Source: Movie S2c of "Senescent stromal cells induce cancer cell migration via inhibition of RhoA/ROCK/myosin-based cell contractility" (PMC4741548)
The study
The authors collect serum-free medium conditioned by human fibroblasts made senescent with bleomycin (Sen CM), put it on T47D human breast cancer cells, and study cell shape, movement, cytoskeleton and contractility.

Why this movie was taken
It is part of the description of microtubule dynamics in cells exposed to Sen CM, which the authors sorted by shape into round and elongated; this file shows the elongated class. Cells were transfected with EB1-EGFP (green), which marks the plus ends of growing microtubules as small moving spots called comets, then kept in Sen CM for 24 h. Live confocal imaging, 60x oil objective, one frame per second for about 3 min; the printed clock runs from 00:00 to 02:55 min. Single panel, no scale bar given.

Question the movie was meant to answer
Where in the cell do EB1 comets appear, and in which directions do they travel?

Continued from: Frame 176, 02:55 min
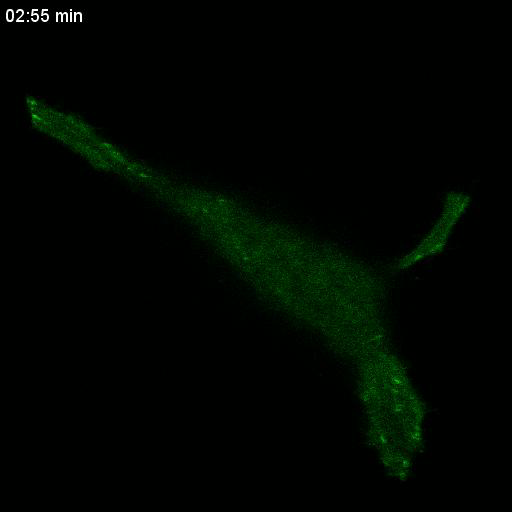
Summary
This spindle-shaped T47D cell continually renews its microtubules within a nearly constant outline. EB1-EGFP marks growing plus ends, so comets report polymerisation, while paused and shrinking microtubules go unmarked. At 00:00 comets occupy all three processes. By 00:16 they crowd the outer thin process, where growth is predominantly distal. From about 00:24 the side process shows the same outward order.

Body microtubules grow both ways along the long axis (00:16–00:56), and two plus ends pass each other at 01:51–01:56, so antiparallel microtubules lie close together. At the broad process's neck, comets grow in from the flank opposite the side process (01:01–01:06, 01:15–01:36, 02:48–02:55) and from the facing flank (00:42–00:50, 01:27–01:42, 02:04–02:12). Two from opposite flanks meet around 02:12, before comets fan out. Farther out, growth is largely tipward or toward the margins. Comets often vanish near the cortex, through catastrophe, pausing or defocus.

Such an array could provide transport tracks and support the elongated shape, but neither function was tested. The tips of the thin and side processes extended only transiently.

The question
The movie answers it largely. Comets appear in the body and all three processes; in the thick body, defocus probably hides some. In the thin process most travel toward the tip throughout, with a few clear inward exceptions in its inner half (01:02–01:14, 01:32–01:40, 02:08–02:19). In the side process they travel outward from base to tip in repeated runs (from 00:24); before that, direction was unclear. In the outer broad process most move tipward, but others cross its neck in both directions or run obliquely to either margin. In the body they move both ways along the axis, more often toward the thin process among traceable runs, and sometimes obliquely. The processes are therefore mostly plus-end-out, while the body and neck are mixed. No scale is given, so growth speeds cannot be stated. The other elongated cell in this series also shows crossing comet paths in its body, but one plane and no untreated cell cannot link this pattern to Sen CM.

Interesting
1. Comets repeatedly appear near one flank of the broad process's neck. This suggests a local minus-end source, perhaps anchored minus ends or Golgi, repeated rescue, or reused tracks. Recurrence is fairly certain; the cause is not, because opposed comets also arrive from the facing flank and part of the fan after 02:18 is probably their crossing. In endothelial cells, CAMSAP2-stabilised non-centrosomal microtubules are needed for polarised shape in soft 3D matrices (PMC5898915). Co-imaging EB1 with CAMSAP2, γ-tubulin and a Golgi marker, then nocodazole washout, would distinguish these.

2. Plus ends are ordered in the narrow processes but mixed in the body, so one centrosome with all plus ends outward does not readily explain the array. I am confident of opposite growth, less so of true bundling. Volumetric EB1 tracking with a tubulin and centrosome label would test it; PRC1 depletion could probe antiparallel crosslinking.

3. The thin process's tip tapers into a narrow, EB1-containing point from about 00:35, lengthens at 01:15–01:24 and again at about 02:05–02:24, and draws back each time. The side process also extends a fine strand carrying an EB1-EGFP spot from about 01:45. Plus ends may probe or support actin-driven protrusions that fail to stabilise; in invading prostate cancer cells, dynamic microtubules and drebrin co-localise in filopodia (PMC5537610). I am unsure, because focus could contribute and the spot could be cytoplasm. Volumetric imaging of EB1, actin and paxillin, with low-dose nocodazole or Arp2/3 or formin inhibition, would help.

